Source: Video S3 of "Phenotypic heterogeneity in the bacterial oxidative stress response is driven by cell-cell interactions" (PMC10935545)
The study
The authors grow E. coli in a "mother machine", a microfluidic chip of narrow dead-end growth trenches (25 µm long) opening onto a channel of flowing medium, and follow single cells exposed to hydrogen peroxide (H2O2).

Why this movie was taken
Wild-type cells and ΔoxyR cells, which lack the H2O2-sensing transcription factor OxyR, were loaded together. Medium with 100 µM H2O2 flows from time 0. Overlay of three channels: red, constitutive PRNAI-mKate2, showing cell outlines; cyan, PgrxA-SCFP3, a reporter of the OxyR response; yellow, MutL-mYPet, which forms foci at DNA mismatches. The ΔoxyR strain made for mixing experiments also carries a YPet plasmid as an identifying marker; strains are not labelled in the frames, and the display colours are inferred from the caption. One field with a row of trenches; the open end is not labelled. Images every 3 min; printed clock -9 to 591 min. Scale bar 10 µm.

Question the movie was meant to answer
How do growth and reporter signal of cells in mixed trenches behave before and during H2O2 treatment, and does this depend on which cells share the trench?

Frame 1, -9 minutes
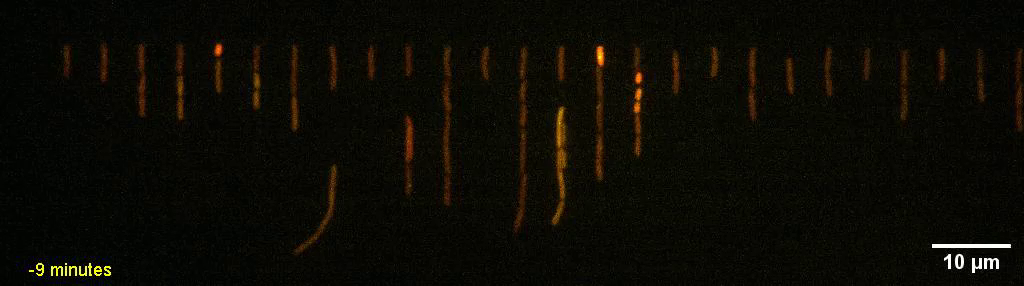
Each trench holds a short file of E. coli fed by diffusion from the flowing medium. As cells grow and divide, they push their descendants toward the mouth, while the mother cell stays at the closed end. That end is probably where the files line up at a common level, since the lowest cells bend sideways as if emerging into the channel.

H2O2 crosses membranes and damages DNA through iron chemistry. In wild type it oxidises OxyR, which is known to induce the scavengers KatG and AhpCF as well as GrxA. ΔoxyR cells cannot mount this induction and must rely on basal scavenging. Because scavenging also lowers H2O2 around neighbours, the experiment asks whether a cell's fate depends on who shares its trench.

Nine minutes before treatment, PRNAI-mKate2 outlines rods in nearly every trench, from one short cell to long files. No PgrxA-SCFP3 signal is evident, as expected with OxyR largely reduced. Some cells have a stronger YPet contribution and may be plasmid-marked ΔoxyR, but strain cannot be assigned securely. A few compact cells are very bright in both mKate2 and YPet; they may be slow-growing or damaged cells that dilute protein poorly. Discrete MutL foci cannot be resolved, and one frame cannot show growth rates.

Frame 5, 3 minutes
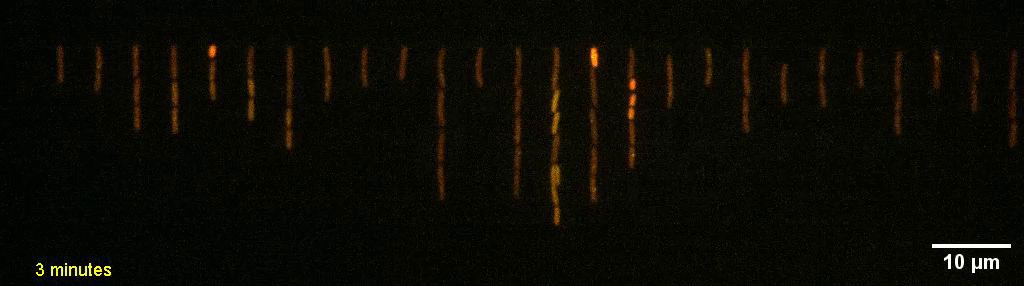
Most cells keep growing as the medium changes to H2O2, and the oxidative response is not yet visible. Ordinary files lengthen by roughly a fifth in 12 minutes, mostly before peroxide arrived, implying doubling in about 45 to 55 minutes. Growth pushes cells away from the aligned end, and loose or bent cells at the far side are gone by -3 minutes, probably swept off by flow. Both support the earlier reading of which end is closed.

In the longest YPet-rich file, a cell slips up beside its neighbour to close the gap below the mother, then divides, its daughters distinct by 0 minutes. The compact mKate2-bright cells barely lengthen, strengthening the idea that they are arrested or nearly so and fail to dilute their protein.

PgrxA-SCFP3 remains undetectable. OxyR oxidation is known to take seconds, but the reporter must be transcribed, translated and matured. Three minutes is also too short to judge slowing, and isolated YPet spots are not yet convincing MutL foci.

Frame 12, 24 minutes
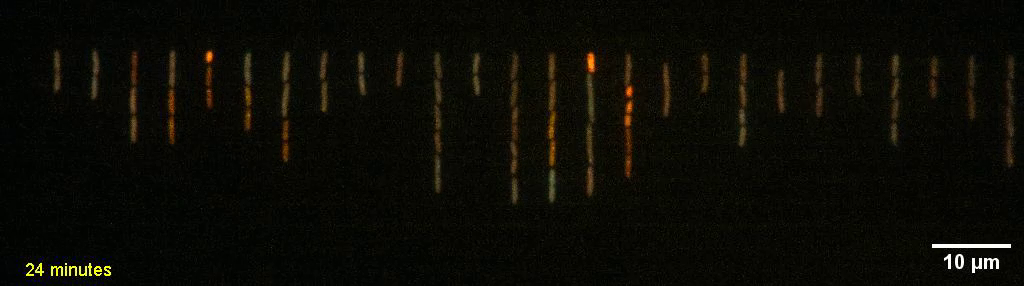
Wild-type cells are now mounting the OxyR response: PgrxA-SCFP3 becomes noticeable around 15 minutes and is clear in many trenches by 21–24 minutes. The lag probably reflects reporter synthesis and maturation rather than slow sensing. YPet-rich cells show no comparable rise, supporting their identity as ΔoxyR.

The longest file is therefore probably mixed rather than uniformly YPet-rich. Its YPet-rich outermost cells leave between 18 and 21 minutes, and the SCFP3-positive cell now nearest the mouth brightens further. Its response had begun before they left, so peroxide exposure at the mouth may have strengthened it but cannot be its sole trigger.

Growth drops in responding and non-responding cells alike: many intact files lengthen only about 5–15% in 21 minutes, against about a third at the earlier rate. Induction thus begins before recovery.

DNA may be taking damage in this unprotected gap. Point-like YPet spots become briefly more frequent, roughly a dozen between 6 and 18 minutes against two or three in the five images before, and almost none at 21–24 minutes. Each lasts only one or two images, so single spots are uncertain, but the timing fits the mismatch burst of about 12 minutes reported in E. coli under the same peroxide dose, before scavengers are induced (PMC9827559).

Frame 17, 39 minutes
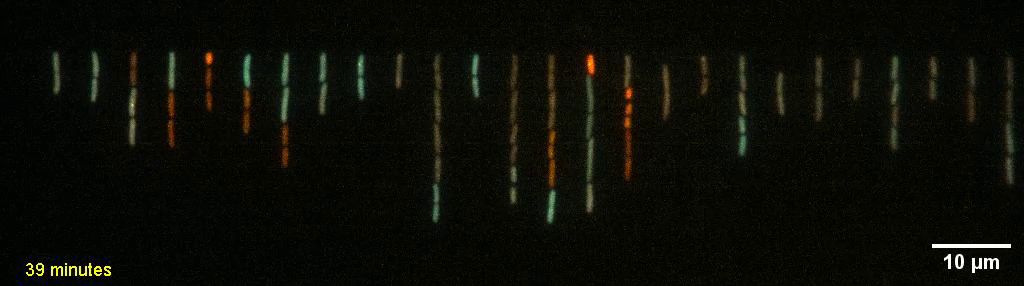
Position within a file now shapes the response. In several long files PgrxA-SCFP3 builds up most in the cells nearest the mouth and stays low in those deeper in. These deep cells supply most of the lengthening, about 25% over 15 minutes in the file with YPet-rich cells in its middle, close to the pre-treatment rate, while its bright outermost cell gains only about 5%. Probably the outer wild-type cells degrade incoming H2O2, paying in slow growth and strong OxyR activity to shelter those behind.

One file gives a natural test: its outermost cell leaves between 27 and 30 minutes, and the newly exposed cells then gain SCFP3.

Several short files brighten throughout and hardly grow, fitting poor shelter, though others stay dim. Wild-type cells behind probable ΔoxyR cells also become bright, suggesting those neighbours shield poorly; the ΔoxyR cells themselves barely elongate. A bright YPet spot at 36 minutes, gone by 39, could be a transient MutL focus.

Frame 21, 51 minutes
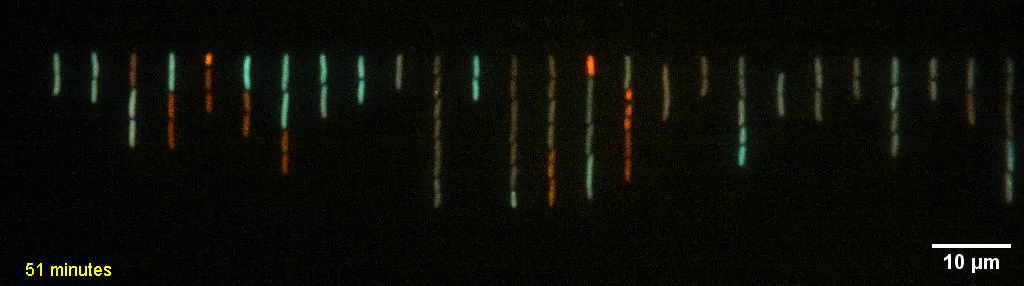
Growth is now recovering in long files, well ahead of short ones. Two long files each lose an outermost cell between 39 and 42 minutes, yet the remaining cells lengthen by about 13–15% in the next nine minutes, close to the pre-treatment rate. Their deep cells stay low in PgrxA-SCFP3, as expected if collective scavenging keeps OxyR activity low while growth dilutes the reporter. One newly exposed outermost cell brightens; the other has not clearly done so, perhaps because of reporter lag. Most short files barely lengthen and remain bright or dim as before.

In the mixed file, the SCFP3-bright outer cell tilts away by 42 minutes and is gone by 51. The inner wild-type cells lengthen by about 25%, pushing the YPet-rich cells outward, but those cells themselves do not measurably elongate. This supports their ΔoxyR identity and suggests that partial shelter has not restored their growth, either because peroxide still reaches them or because earlier damage persists. They now face the mouth, testing whether they can protect the cells behind.

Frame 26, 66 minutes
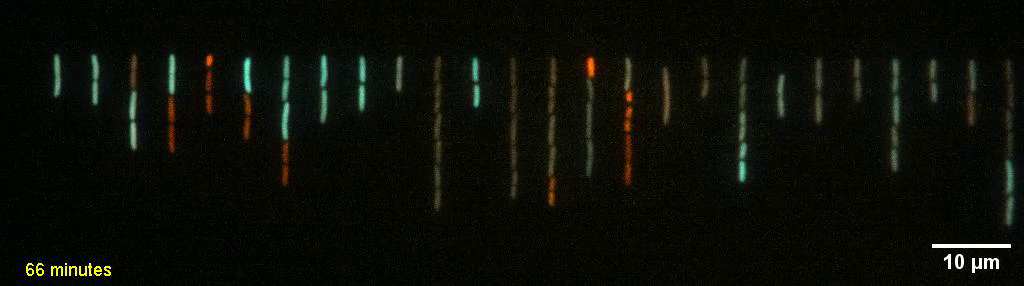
Deep wild-type cells have largely regained their pre-treatment growth rate, and file length seems to matter as much as who is outermost. In the mixed file, one of the exposed YPet-rich cells leaves between 54 and 57 minutes and the rest do not elongate. The wild-type cells behind them nevertheless lengthen by about 27% in 15 minutes, with little SCFP3. This refines the earlier idea: probable ΔoxyR neighbours may shield poorly, but a long enough wild-type group probably scavenges enough to protect itself.

In the file behind the compact mKate2-bright cell, the deep cells grow about as fast and dim in SCFP3, consistent with dilution. The SCFP3-bright outer segment barely elongates, then leaves between 63 and 66 minutes.

Two other long files keep growing after losing outermost cells; their new outer cells show only a faint SCFP3 rise, perhaps because defences are already induced. Mid-length responding files now lengthen by about 13–18%, while most short files and probable ΔoxyR cells remain nearly stalled.

In one long, dim file a YPet spot is clear from 51 minutes and rides outward inside its cell, close to one pole, with only brief fading. It is the first convincing MutL focus candidate, and its cell line keeps growing while it persists.

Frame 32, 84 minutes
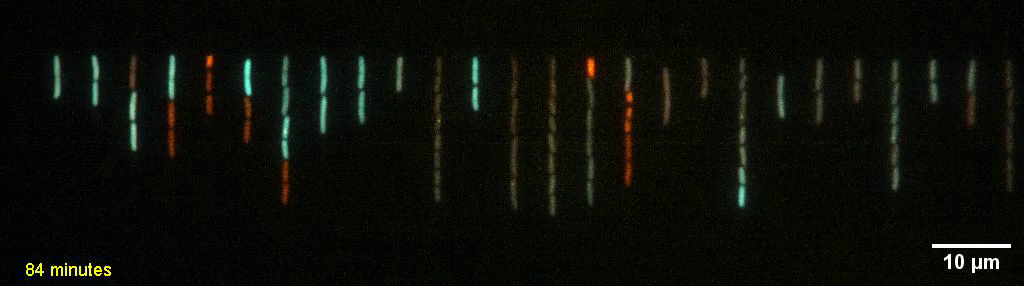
Recovery is spreading from the deep wild-type cells into shorter groups. In the mixed file, the last YPet-rich cell leaves by 69 minutes. The wild-type cells, now directly exposed, still lengthen by about 30% in 18 minutes with little SCFP3, strengthening the case that an adequate wild-type group protects itself.

The file at the edge of the field shows the division of labour: its SCFP3-bright outer cell barely elongates while those behind gain about 30% and push it outward until it leaves between 81 and 84 minutes. Its dim successor has only just been exposed, too recently for the reporter to tell.

Several mid-length responding files lengthen by about 15–23%, and some of their cells dim, consistent with growth diluting SCFP3. Probable ΔoxyR cells are carried along without elongating, and the shortest files remain nearly stalled.

Three growing files now carry a lasting YPet spot that travels with its cell: the one seen since 51 minutes, and two more from about 72–75 minutes. They are MutL focus candidates. DNA mismatches are reported to be transient (PMC9827559), so a spot lasting more than 30 minutes could instead be an unresolved site or an aggregate.

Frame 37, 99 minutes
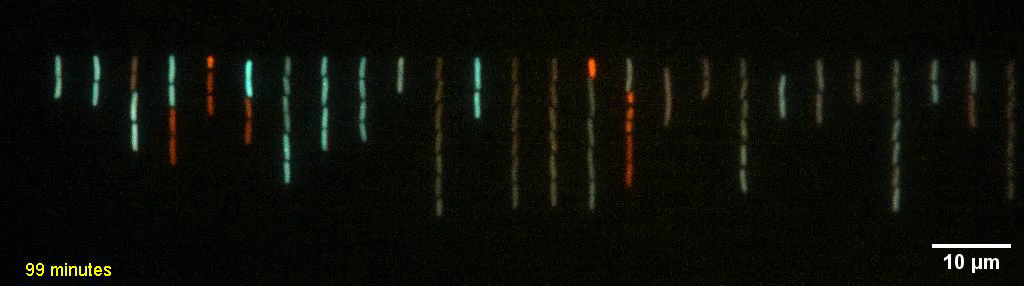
Wild-type cells are recovering in progressively smaller groups, while probable ΔoxyR cells are still only carried along. In the mid-length file capped by two mKate2-rich segments, the wild-type cells lengthen by about a quarter and push that cap, which barely elongates, out between 93 and 96 minutes. Their brightest members lose PgrxA-SCFP3 signal as they grow, consistent with dilution. Behind another mKate2-rich group, just two SCFP3-positive cells gain about 20%, so induced defences may now partly make up for small numbers and poor shielding.

The SCFP3-bright cell capping a long file also barely elongates; growth behind it moves it outward until it and its neighbour leave between 96 and 99 minutes. Several longer, dim files shed outer cells and keep growing without obvious SCFP3 induction, suggesting near-normal turnover. The shortest files remain almost stalled.

The YPet spots end differently. One leaves inside its outermost cell between 90 and 93 minutes, and another is last seen near 90 after about 40 minutes. The third, in the long capped file, is bright to 87 minutes and then faint, which could be a MutL focus resolving or simply drifting out of focus.

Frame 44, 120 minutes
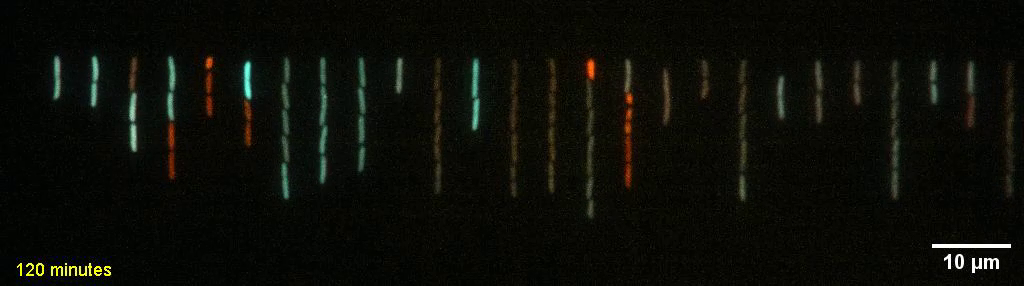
Wild-type recovery now reaches responding cells at the trench mouth. In one file, the two SCFP3-bright outer cells lengthen by about 23% from 99 to 114 minutes, nearly matching the dimmer cells behind them, before the outermost leaves by 117. Earlier bright cap cells barely grew, so sustained OxyR induction has probably raised scavenging enough to permit growth even where incoming H2O2 is highest. Two neighbouring mid-length files gain about 35% in 21 minutes, close to the pre-treatment rate, while PgrxA-SCFP3 dims. This fits dilution and probably less OxyR activity as internal H2O2 falls.

Behind probable ΔoxyR cells, the small SCFP3-positive group gains about 25% and pushes those hardly growing cells outward. A short, bright file gains nearly 20%, but most others, including the SCFP3-brightest one, remain stalled. Strong induction alone therefore does not restore growth; group size or earlier damage probably also matters.

In the long file that lost its SCFP3-bright cap, the YPet spot that had faded returns from 102 to 114 minutes, apparently in the same cell, and is gone by 117. Its earlier fading was therefore probably not repair. A spot recurring for about 40 minutes in a growing cell fits a lasting lesion or an aggregate better than one quickly repaired mismatch.

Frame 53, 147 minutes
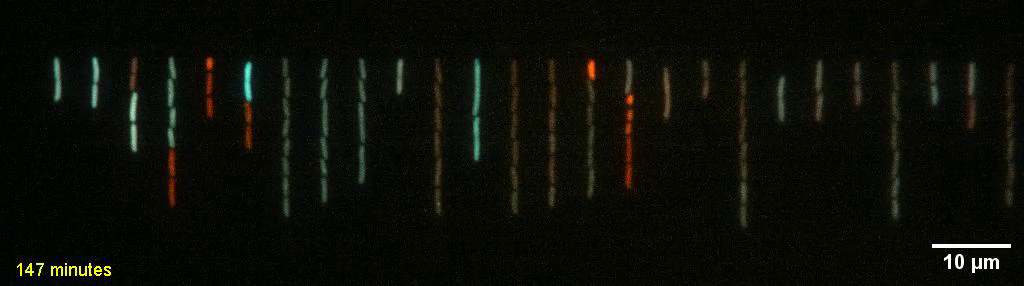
The wild-type cells in recovered files now resemble a steady population: they grow near the pre-treatment rate, shed cells, and keep losing PgrxA-SCFP3 signal. In the file whose outer cells were brightest, that pair keeps elongating and dividing, then leaves in turn by 138 minutes. The dim successors show no clear SCFP3 rise nine minutes later, though reporter lag means this is only suggestive. Probably enough scavenging capacity has accumulated to hold internal H2O2 down even at the mouth.

Recovery also reaches small, strongly induced groups. A bright two-cell file lengthens by about 40–45% in 27 minutes while dimming slightly. Its innermost cell reaches about 7.5 µm undivided and the outer one at most begins to constrict, so division may lag behind growth. Behind probable ΔoxyR cells, the small wild-type group gains about 40% and dims, pushing those non-elongating neighbours outward.

The most SCFP3-bright cell, most short files and other probable ΔoxyR cells remain nearly stalled, so outcomes are splitting into regrowth and lasting arrest.

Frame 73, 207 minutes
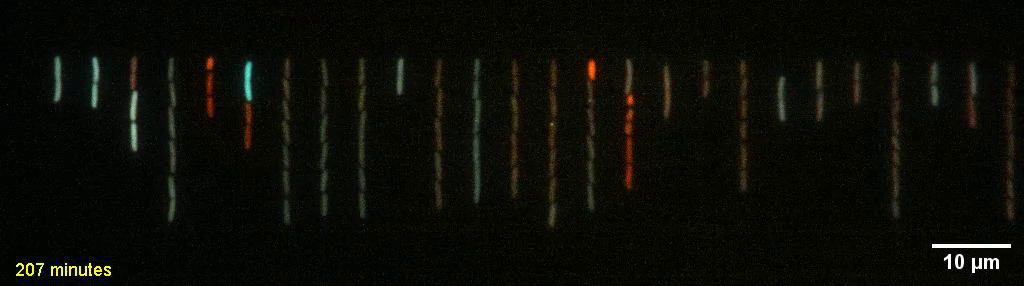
The population has split into regrowing wild-type groups and cells in lasting arrest. The bright two-cell file completes its recovery: it lengthens by about 35% by 168 minutes, near the pre-treatment rate. Its outer segment has divided by then and the innermost segment later, so division lagged growth, as suspected. It sheds a cell around 177 minutes, and its PgrxA-SCFP3 fades as growth dilutes the reporter.

The small wild-type group behind probable ΔoxyR cells gains about 45% by 177 minutes, expelling those non-elongating neighbours in turn. Now at the mouth, it keeps growing and dimming, so it does not need their cover. Most recovered files converge on low SCFP3, often slightly higher near the mouth, probably because outer cells meet more H2O2.

The SCFP3-brightest cell, the short files and the remaining probable ΔoxyR cells scarcely lengthen in an hour. They retain their fluorescence, consistent with intact envelopes and little dilution, but viability is unknown. A lone YPet spot at 207 minutes is only a candidate MutL focus.

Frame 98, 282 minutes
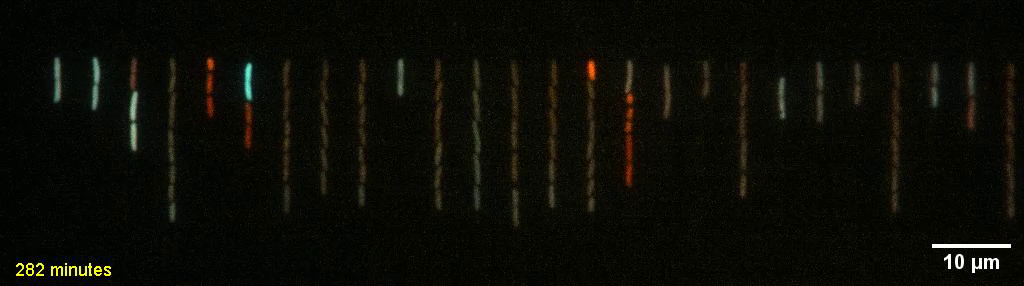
One late-recovering wild-type lineage finishes returning to a normal cell cycle. In the former two-cell file, which still has the most PgrxA-SCFP3, the outermost cell elongates with little sign of division, reaching about 10 µm by 219 minutes and about 12 µm by 228–231, when it bends out of the mouth. The cells behind it are already dividing at roughly 3–4 µm. The long cell is gone by 234 minutes, and the remaining cells keep ordinary lengths and dim toward the level of other recovered files. Growth thus resumed before division, and normal division returned first in the inner cells. DNA damage may have triggered the SOS division inhibitor SulA, although no SOS reporter is present here.

The other long files keep shedding cells and refilling at low SCFP3, with a doubling time near 50 minutes, consistent with a sustained, adapted state. The SCFP3-brightest cell, the short files and the probable ΔoxyR cells remain nearly unchanged, reinforcing lasting arrest. The lone YPet spot is followed by one farther out in the same file at 219 minutes, absent by 231, perhaps one MutL focus carried by growth.

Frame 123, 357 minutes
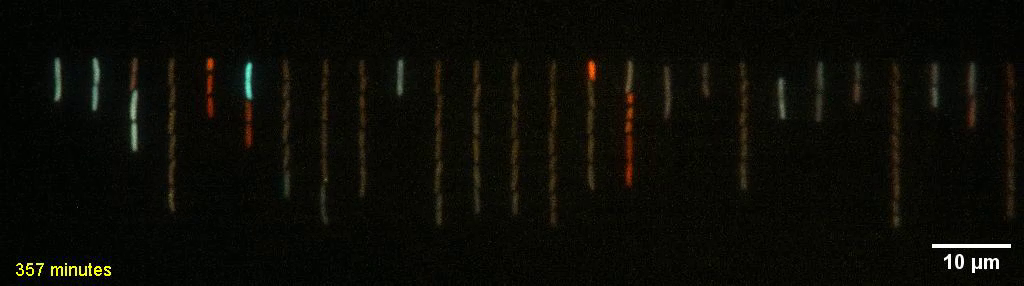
The regrowing wild-type files hold an adapted steady state under continuing peroxide: they repeatedly lose outer cells and refill without a new wave of PgrxA-SCFP3, still doubling in about 50 minutes. The last lineage to recover still had more SCFP3 than its neighbours at 282 minutes. By about 333–357 minutes its inner cells nearly match them, as expected if growth dilutes old reporter while scavenging keeps OxyR activity modest. Slightly higher SCFP3 often remains near the mouth, fitting a shallow peroxide gradient.

The arrested cells show no rescue. A group of probable ΔoxyR cells about 12 µm long stays the same length for 75 minutes, although wild-type groups of similar size recovered, so numbers probably help only when OxyR can raise scavenging. The SCFP3-brightest cell and the short files are equally static. Behind one growing file, the compact mKate2-bright cell remains stalled at the closed end, so its neighbours now sustain that file.

A few YPet spots recur in growing cells. One near a cell pole shows at 306–309 minutes and again, farther out on the same growth path, at about 327 and 348–354. Another appears at 351 near a mouth and is still there at 357. Some MutL candidates thus last or return, which fits persistent sites or aggregates as well as mismatches.

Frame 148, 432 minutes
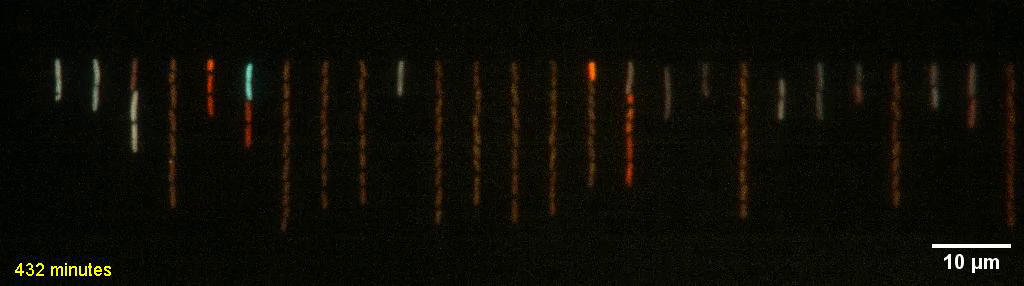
The steady growth of the wild-type files is ending, and their PgrxA-SCFP3 falls with it. Up to about 350 minutes they doubled in roughly 50 minutes; they slow slightly from about 370, double in about 70 minutes near 400, and by 411–426 grow at half the pre-treatment rate. Cells keep dividing meanwhile, so their mean length drops from about 2.4 to 2.1 µm. Growth slowing before division is the order expected as nutrients run short.

The extra SCFP3 near the mouths declines over the same period and is gone by about 420 minutes, leaving only slightly more than before treatment. Slower growth should dilute the reporter less, so its synthesis must have dropped. Less peroxide may be arriving, or starving cells may make less reporter; the frames do not show which. Failing medium supply would explain both changes. In another recording of mixed trenches from this study, wild-type files keep growing and stay SCFP3-rich at the mouth to 591 minutes, so this is not the usual course of adaptation.

Arrested SCFP3-positive cells also lose some SCFP3 without growing, so bleaching or slow protein loss contributes. The probable ΔoxyR group of about 12 µm and the short files still do not elongate. One recurring YPet spot is carried outward again at 393–432 minutes, and the spot near a mouth lasts to about 375.

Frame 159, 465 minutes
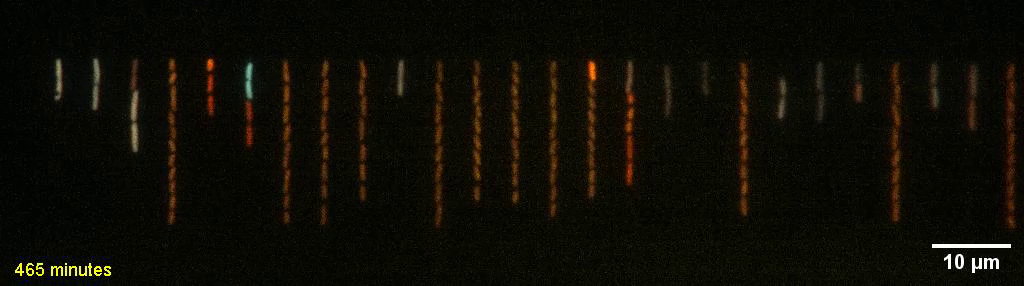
The wild-type files slow further together, from about two-fifths of the pre-treatment rate at the start of this period to a tenth by its end. Two files with no evident loss lengthen by only about 10–11% in 33 minutes, where the pre-treatment rate would give roughly 50–60%. Others take 15–27 minutes to gain 6–7% before shedding an outer cell, then barely advance.

Cells stay short with clear boundaries, about 2.1 µm each. Their mKate2 and YPet signals both climb by roughly half, as expected if synthesis continues while slower growth dilutes stable proteins less.

PgrxA-SCFP3 stays near its pre-treatment level from mother cell to mouth, while the other two proteins accumulate. The OxyR promoter is therefore probably little active, although cells short of nutrients might make too little reporter to show fresh stress. A simultaneous slowdown across separate trenches suggests a shared cause, probably failing medium supply, which would also reduce peroxide delivery.

The arrested cells and probable ΔoxyR groups remain unchanged in length.

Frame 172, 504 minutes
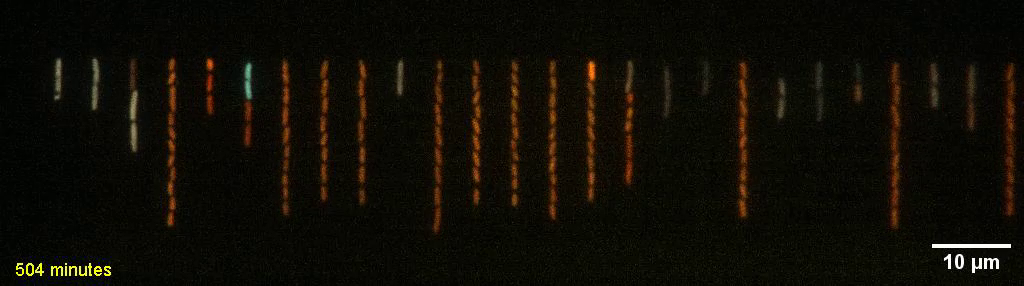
The wild-type files have almost stopped growing. Those that keep their outermost cells lengthen by only about 1–4% in 39 minutes, against 10–11% in the previous 33. Three other files lose outer cells and barely refill; one, shortened by 468 minutes, gains only 1–2% afterwards. This strengthens the case for a shared limit on growth, probably failing medium supply, although the frames do not show flow.

The cells remain short with clear boundaries, as expected after division outlasts growth. Their PRNAI-mKate2 rises by roughly 20–45% and YPet by somewhat less, while arrested cells do not brighten in parallel. Residual synthesis and fluorophore maturation probably continue with little dilution.

PgrxA-SCFP3 stays low. That is weak evidence against peroxide stress now, since nutrient-limited cells may make too little reporter to reveal it.

The arrested cells and probable ΔoxyR groups are unchanged in length, so growth rate no longer separates them clearly from recovered wild type; their histories do.

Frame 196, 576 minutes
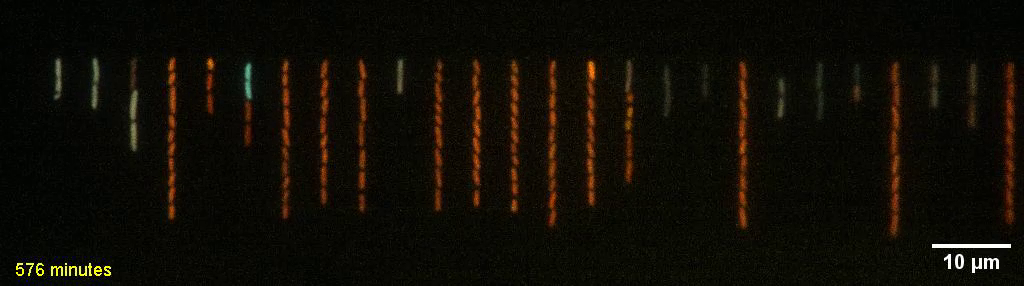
The wild-type files remain almost arrested, with only residual growth. Over 72 minutes, most intact files lengthen by about 1–7%, roughly the slow pace already reached by 504 minutes. Two files lose outer cells, by 507 and 534 minutes, and barely refill. These losses show that cells can still be carried away, so the channel may not be fully still. Depleted medium could limit growth as well as stopped flow could.

The cells stay short and clearly separated. Their PRNAI-mKate2 rises by a further 10–20% while YPet changes little, so mKate2 synthesis or maturation probably outlasts that of MutL-mYPet with almost no dilution. Arrested cells do the opposite: in the probable ΔoxyR file, the compact cells lose about a tenth of their mKate2 while YPet holds steady, which could be bleaching or slow loss of old protein without replacement. Recovered cells are thus still making protein although they no longer grow.

PgrxA-SCFP3 does not visibly rise. The SCFP3-brightest cell, the short files and the probable ΔoxyR group persist without elongating, so retained fluorescence still cannot tell dormancy from death.

